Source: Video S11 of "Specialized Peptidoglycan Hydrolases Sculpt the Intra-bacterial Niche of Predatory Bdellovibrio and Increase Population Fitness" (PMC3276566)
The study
Bdellovibrio bacteriovorus HD100 is a small predatory bacterium that attaches to other Gram-negative bacteria, enters their periplasm and replicates there. The authors delete two dacB-like genes, bd0816 and bd3459, which resemble genes for peptidoglycan-cutting PBP4 enzymes, and test what they do in predation.

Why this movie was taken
It is one of a set of time-lapses of single prey cells with two Bdellovibrio attached, used to compare wild type and mutants. Here the predators are the double deletion mutant (Δbd0816 Δbd3459) and the prey is one E. coli K-12 MG1655 cell. Single-panel phase contrast, no fluorescent marker. Predators and prey were mixed, incubated 10 min at room temperature, then placed on a 1% agarose-Ca/HEPES pad. Images were taken at 1 min intervals with a 100× objective; playback is 7 frames per second. Some file frames are repeats (71 frames, about 43 distinct) and no clock is printed. Scale bar 2 µm.

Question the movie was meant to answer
When two mutant Bdellovibrio are attached to one prey cell, what does each do, and when relative to the other?

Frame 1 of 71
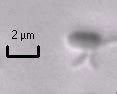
Two Bdellovibrio are attached to a single E. coli cell, and both are still outside it. They project from neighbouring sites on the same flank as small, faint bodies, each with one end toward the prey. The prey is still a short rod about 2 µm long and phase-dark, so its dense cytoplasm seems intact and its wall still holds a rod shape. A thin extension beyond one prey pole could be another bacterium, but I can't identify it.

In wild-type predation, Bdellovibrio attaches by its non-flagellated pole, opens a small pore through the outer membrane and peptidoglycan, squeezes into the periplasm and reseals the entry site. The prey usually rounds into a bdelloplast, in which the predator grows by digesting the prey cytoplasm. PBP4-type enzymes elsewhere cut the peptide cross-links that stiffen peptidoglycan, so Bd0816 and Bd3459 are candidates for loosening the prey wall during invasion.

These predators lack both enzymes. The movie can therefore show whether they still enter, whether the prey rounds, and whether the first entry shuts out the second predator or leaves the wall open to it. Attachment happened before filming, so a first entry time here counts from the start of imaging, not from first contact.

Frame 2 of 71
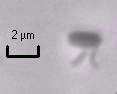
Both mutant predators remain outside, fixed to the same two sites on the prey's flank, and neither has begun to enter. Each still projects about a micrometre from the prey surface. Their outlines are clearer now, and one shows the curved body typical of Bdellovibrio. Sharper focus probably explains this better than growth or movement, so this frame gives the better baseline for judging later shortening as a body passes inside.

The prey keeps its length and rod shape, so its peptidoglycan is still holding that shape. The predators may already be working on the envelope at the contact points, but phase contrast can't show that.

The thin extension at the prey pole has gone within one interval and the prey is unchanged, so it was probably a separate bacterium, perhaps a passing Bdellovibrio, and not part of the prey. The contest is therefore between the two attached predators.

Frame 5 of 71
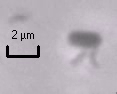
Neither mutant predator has started to pass into the prey. Both keep the same contact sites, nearly the same angles and the same exposed length of about a micrometre. Because some frames are repeats, this covers only a minute or two, so the wait says nothing yet about whether losing the two enzymes slows entry. Holding position while unattached cells move about suggests that both are firmly anchored. In wild-type Bdellovibrio, reversible first contact gives way to irreversible attachment before the entry pore opens, and these two are probably at that stage.

The prey remains a dense rod of unchanged length, with no rounding or loss of contrast to suggest a weakened wall or leaking cytoplasm.

A blurred, slender body, probably another bacterium slightly out of focus, appears several micrometres away in the latest frame only. It fits the earlier idea that unattached cells are passing through, and it isn't touching this prey.

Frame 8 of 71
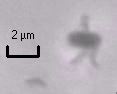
A third slender bacterium, probably another Bdellovibrio, has met the prey on the flank opposite the two attached mutants. It was absent one image earlier, so it arrived within about a minute, as expected of a swimming cell. It stands end-on to the prey, the posture of a predator touching with one pole, but one image can't separate reversible first contact from a chance pause or overlap. If it stays, the earlier note that the contest involves only the two attached cells would need revising.

The two original predators keep their contact sites and full exposed length, so neither has begun to enter. The prey remains a dense rod, and its slightly softer outline is within what focus could produce.

The distant slender cell has left its place and a similar one lies elsewhere. They could be the same swimmer, and the third visitor could equally be that cell; one-minute sampling can't say which.

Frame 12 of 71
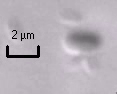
The third visitor has let go of the prey, so its contact was brief. It no longer stands end-on against the flank, and a slender cell now lies separated from the prey on that side, probably the same one after release. That fits reversible first contact or a chance collision, and it leaves the contest to the two original mutants. The step took a single interval, because the preceding frames were repeats of one image.

The two original predators are probably still attached. Both survive as faint traces on their own flank, but the whole field has dropped out of focus, so their fading can't be read as entry. The same defocus explains the prey's blurred, broader outline and bright rim, so I don't read rounding here; it is still elongated and dense.

The distant cell has left its place, and another faint one lies elsewhere, so free bacteria are still moving around this prey.

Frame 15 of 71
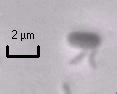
Both mutant predators are still anchored outside the prey, and neither has begun to enter. With focus restored, each projects slightly more than a micrometre from its original site on the flank, about the same exposed length as at the start, and one keeps its curved shape. This confirms that their fading in the last note was defocus. Keeping their sites and lengths for several minutes, while the third visitor left, supports irreversible attachment. If they are opening the envelope, the pore hasn't yet let a visible length of either body through. Wild-type cells also pause before entering, so this wait can't be blamed on the missing enzymes.

The prey is again a sharply bounded, dense rod about 2 µm long, so its wall still holds its shape, and the broad outline seen before was not rounding.

The visitor is no longer beside the prey. A slender cell now lies a few micrometres beyond the attached pair and could be the same swimmer or another one.

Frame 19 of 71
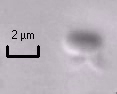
Both mutant predators still appear to be outside the prey, but their free ends may have swung about their contact points. One body now lies more nearly parallel to the prey's flank, and the other's faint trace is displaced toward the nearer prey pole. A cell anchored by one pole could pivot this way, for instance by residual flagellar motion or a shift of the prey on the pad. Focus has slipped again, though, which distorts such thin bodies. For the same reason, the shorter visible length of the first predator and the pale gap between it and the prey can't be read as entry or detachment.

The prey is still elongated and dense; its softer, slightly broader outline resembles the earlier defocused image, so I see no evidence of rounding or lysis. The unattached slender cell has gone within this single interval, which suggests it was still motile, while the pair remains at the prey.

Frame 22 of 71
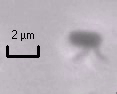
Both mutant predators are still anchored outside the prey, and neither has measurably entered, but the one nearer the prey pole has pivoted. With focus back, each body runs unbroken to the same flank and still exposes about a micrometre, so the pale gap in the last note was defocus and not detachment. The mid-prey predator again projects obliquely instead of lying along the flank, so its apparent swing was probably defocus. Its partner's swing was real: the free end now points toward the nearer prey pole, some 30-40° from where it stood in the last sharp image, while its contact site hasn't moved. A cell held irreversibly by one pole would swing this way, driven by residual flagellar motion or a nudge on the pad.

Any pore being opened is still hidden. Each predator would need to cut through the outer membrane and peptidoglycan before its body could visibly shorten, and neither yet has a clear lead. The prey remains a dense rod about 2 µm long, so its wall still holds its shape despite two attackers at neighbouring sites.

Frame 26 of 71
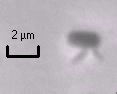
Neither mutant predator has begun to enter. Both are still held at their neighbouring sites on the prey's flank, each exposing about a micrometre of body. The predator nearer the middle of the prey looks slightly longer and more continuous than before, which sharper focus explains, and it argues against any hidden shortening on that side. The other lies a little closer to its partner and looks less curved, a change small enough to be a slight pivot about its attached pole or an effect of focus. Its exposed length has not clearly fallen, so it has no lead.

The prey stays a dense rod about 2 µm long, with no rounding or loss of contents. Several of these frames repeat, so only a minute or two has probably passed. Wall cutting may be under way beneath the contacts, but no opening has yet let either body pass visibly inside.

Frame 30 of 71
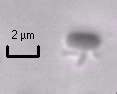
Both mutant predators are still outside the prey, while another slender cell, probably a further Bdellovibrio, has come alongside. It lies roughly parallel to the prey flank and reaches toward the side of the predator nearer mid-prey. It was absent one image earlier, so it probably swam in. I can't see a pole of it seated on the prey, so I don't count it as a third attached attacker.

The mid-prey predator now stands more steeply but keeps its contact site and most of its exposed length, so it has probably pivoted about its anchored pole, perhaps nudged by the newcomer. Its partner is reduced to a short, faint trace. That could be the start of entry or a tilt out of the focal plane. Focus has shifted in this image, so I don't call entry until the shortening persists.

The prey remains an elongated, dense rod, and its slightly broader, uneven outline fits that focus shift better than rounding.

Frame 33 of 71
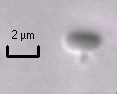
The mid-prey mutant now exposes less of its body, one image after its partner began to, so both may be entering within about a minute of each other. The mid-prey predator keeps its contact site and stands almost upright, with about 0.7 µm visible where it showed just over 1 µm one image earlier. A body passing through a pore would shorten this way from its free end. A tilt out of the focal plane would look the same, and focus is still poor. Its partner, already a short trace while the mid-prey cell was still full length, has now nearly gone. Comparable blur earlier left both full-length bodies traceable, so focus alone is a weak explanation. If both are entering, the partner has a slight lead, but it could also have tilted or let go.

The slender newcomer has left within this single interval, which supports the view that it was never anchored.

The prey remains dense and elongated. Its outline is slightly broader and more tapered at one end, but with this defocus I don't read rounding. Persistent shortening in a sharp image would separate entry from tilt.

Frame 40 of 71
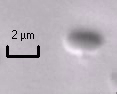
The mid-prey mutant is now probably entering the prey. Its exposed body shortens in steps over successive one-minute images, from about 0.7 µm to a short stub and then to a faint trace at the same contact site. Earlier images with as much blur still showed its whole body, so a one-way loss of length at a fixed site favours passage through a pore over defocus. A progressive tilt is still possible, how much of the faint trace is hidden by the halo can't be judged, and no predator can be made out inside.

If this is entry, it began after some nine or ten minutes outside, and neither missing enzyme is strictly needed to get through the wall. The partner, which shortened first, can no longer be told from the prey's bright halo, so it may be inside or nearly so. A slender cell has appeared a few micrometres away in the latest image. It could be another swimmer or the partner set free, so detachment isn't excluded.

The prey is still dense and elongated, so the wall has neither burst nor clearly rounded; its broad outline remains unreliable in this focus.

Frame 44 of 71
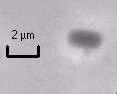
The mid-prey mutant is only partway into the prey. With focus improved, a stub of about 0.5 µm still projects from its contact site, roughly half of what it exposed in the last sharp image. Shortening that persists in a clearer view supports passage through a pore, though a tilted body could still look short. The stub sits within about 0.1 µm of the mid-prey cell's old site and about 0.4 µm from the partner's, so it is most likely the mid-prey cell.

The partner is no longer visible at its neighbouring site, although the halo that hid it has weakened. It has probably entered ahead of the mid-prey cell, whose entry is still in progress, but it could also have detached. The slender cell seen nearby has gone within this interval, as a swimmer would, and it can't be identified. I can't see a predator inside the prey to decide.

The prey remains a dense, blunt-ended rod about 2 µm long, so the wall has neither rounded nor burst. Only one new image separates these views, so this says little about entry speed.

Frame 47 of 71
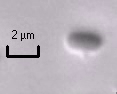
The mid-prey mutant is probably still partway through the prey wall, but this single new image can't show whether it has advanced. Its projecting stub has shrunk to a faint trace at the same contact site. Focus slipped in the same interval, and a similar slip earlier hid a stub that then reappeared, so I don't count this as completed entry. The bright halo along that flank is interrupted just where the stub stood, which suggests some of the predator still fills that spot outside the prey.

The partner remains undetected at its old site, now under the brightest part of the halo, so whether it entered first or left is still unresolved.

The prey keeps its length and elongated form. Its flank on the predators' side looks paler, but uneven defocus explains that better than a predator lodged in the periplasm or loss of cytoplasm. The wall therefore shows no sign of bursting or rounding while at least one attacker appears to be breaching it.

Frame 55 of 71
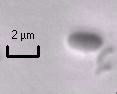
The mid-prey mutant has probably passed almost entirely into the prey. Its faint stub and the break it made in the flank's halo shrink over successive images, and the halo is now nearly continuous across the contact site. The loss runs one way at a fixed place while the prey's blur changes little, which favours entry over tilt or defocus. Detachment is less likely, as no released body appeared there while the stub faded. The last half micrometre of body has therefore taken about three minutes to disappear.

The partner hasn't reappeared, so it may have entered earlier, but its fate remains unresolved.

The prey is still a dense, blunt, elongated cell with no sign of lysis. Its paler flank persists, but I can't distinguish a predator in the periplasm from uneven focus.

One or two slender, curved cells, probably Bdellovibrio, have arrived near one prey pole within a single interval. None is clearly seated on the wall, and they are too far from the contact site, and too abrupt in arrival, to be the stub re-emerging.

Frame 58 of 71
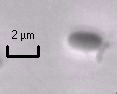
At least one of the newly arrived cells, probably Bdellovibrio, has moved up against the prey pole, close to the flank the first pair attacked. A slender body and a short knob now meet at or beside the pole, where one interval earlier the curved cells lay slightly clear of it. They could be two cells or one bent one. A shift this large within about a minute suggests they are still motile, so this may be reversible contact like the third visitor's. They came from outside, so I don't read them as the original partner re-emerging.

The mid-prey mutant has not reappeared. Only a slight dip in the halo remains at its contact site, which still fits almost complete entry, with a small part perhaps still in the pore. The partner's fate is unchanged.

The prey stays dense, blunt and elongated, so if a mutant is inside, its entry has not yet visibly rounded or burst the wall.

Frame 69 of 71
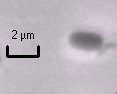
The mid-prey mutant has probably finished entering. The last slight dip in the halo at its contact site fades and doesn't return, even as the prey's focus changes, and no body is released there. The partner hasn't reappeared either, so two entries are the likeliest reading. The partner was lost from view first and the mid-prey cell a few minutes later, though neither predator is visible inside.

The prey is still a dense, blunt, elongated cell of about 2 µm, several minutes after most of the predator's body disappeared. It remains about twice as long as wide, as at the start. If entry did occur, the wall was breached without rounding. In wild-type predation rounding usually accompanies entry, and it has been assigned to Bd0816 and Bd3459 cutting the prey's peptide cross-links (PMC4686830). The unrounded prey fits their absence, though this movie doesn't show the wall chemistry.

The late arrivals stayed at the pole for three one-minute images, longer than the third visitor, then shifted abruptly: one slender body now points away from the pole and only a short trace remains near the flank. That looks like pivoting or partial release; the sudden shortening is no evidence of another entry.

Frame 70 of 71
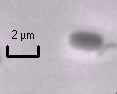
The predators and prey haven't visibly changed. This frame appears to repeat the last image, so probably no biological time has passed, and the prey's unchanged shape adds no further evidence that its wall resists rounding.

The state of the system is therefore as before. Neither original mutant can be seen outside at its old site. The mid-prey cell has probably entered, and its partner either entered unseen or left. The prey remains a dense, blunt, elongated cell, with no sign that its wall has burst or its cytoplasm has leaked. The slender late arrival still points away from the prey pole, with a short trace near the flank. Because the image is a repeat, its unchanged position can't be taken as a sign of firm attachment.

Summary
Bdellovibrio anchors to prey by one pole, opens the envelope and moves into the periplasm. In wild type, Bd0816 and Bd3459 cut the prey's peptide cross-links and round it (PMC4686830). The 71 frames hold only about 21 distinct one-minute images, fewer than the 43 stated, so the movie covers about 20 min. Times count from the start of imaging, not from first contact.

Two mutants lacking both enzymes stayed full length outside neighbouring sites on one E. coli flank for about 8–9 min, while unattached cells came and went. The partner was a short trace at about 9 min, nearly gone at 10 and absent in a sharp image at 13. The mid-prey mutant was still full length at 9 min, about 0.7 µm at 10 and a 0.5 µm stub at 13. It had nearly disappeared by about 16 and probably entered completely by 20 min.

The prey remained a dense cell about 2 µm long and twice as long as wide, without rounding or lysis. Neither predator could be seen inside, so entry is inferred from progressive shortening at a fixed site.

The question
This movie answers the question partly. The mid-prey mutant probably entered: its body shortened at one site (frames 33–44), the remaining stub faded (47–55), and it did not reappear (58–70). The partner shortened about one image earlier (frame 30) and was undetected by frame 44, while the mid-prey stub still projected. Both bodies had stayed traceable in equally blurred earlier images, so focus alone is a poor explanation. I can't exclude that the partner detached.

The best reading is two overlapping, nearly synchronous entries: onsets about a minute apart, with the partner finishing a few minutes earlier. This differs from the mutant pair in Video S12, where the second cell stayed outside at full length for about six minutes after the first had gone. So a first entry in progress did not exclude the second predator. A wild-type pair can also enter together, with the prey rounding (Video S8), so the overlap here can't be put down to the missing enzymes. The lack of rounding is what sets this prey apart from that one.

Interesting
1. The prey kept its rod shape through probable double entry: its length-to-width ratio stayed near 2, while the prey in Video S8 fell from about 1.8 to 1.3. Wall breach and rounding are therefore separable. The last sharp images are perhaps 5–10% wider, possibly room made for predators in the periplasm, but that is close to focus error. Measure prey width with a periplasmic marker through single and double entries.

2. The two mutants waited together and then shortened within about a minute of each other. A shared change in the prey wall, for instance one pore easing the next less than half a micrometre away, could link them; similar attachment times or chance could too. Confidence is low in one cell. Time many double entries against the distance between contact sites.

3. Late arrivals lingered at one pole of the already attacked prey for at least three images (frames 58–68), whereas the third visitor was seen in only one. Rounding by these enzymes is thought to act as an occupancy signal that prevents a second entry (PMC4686830), so an unrounded, invaded cell might still attract predators, but chance is just as likely. Measure contact durations on invaded and uninvaded prey, rounded and unrounded.

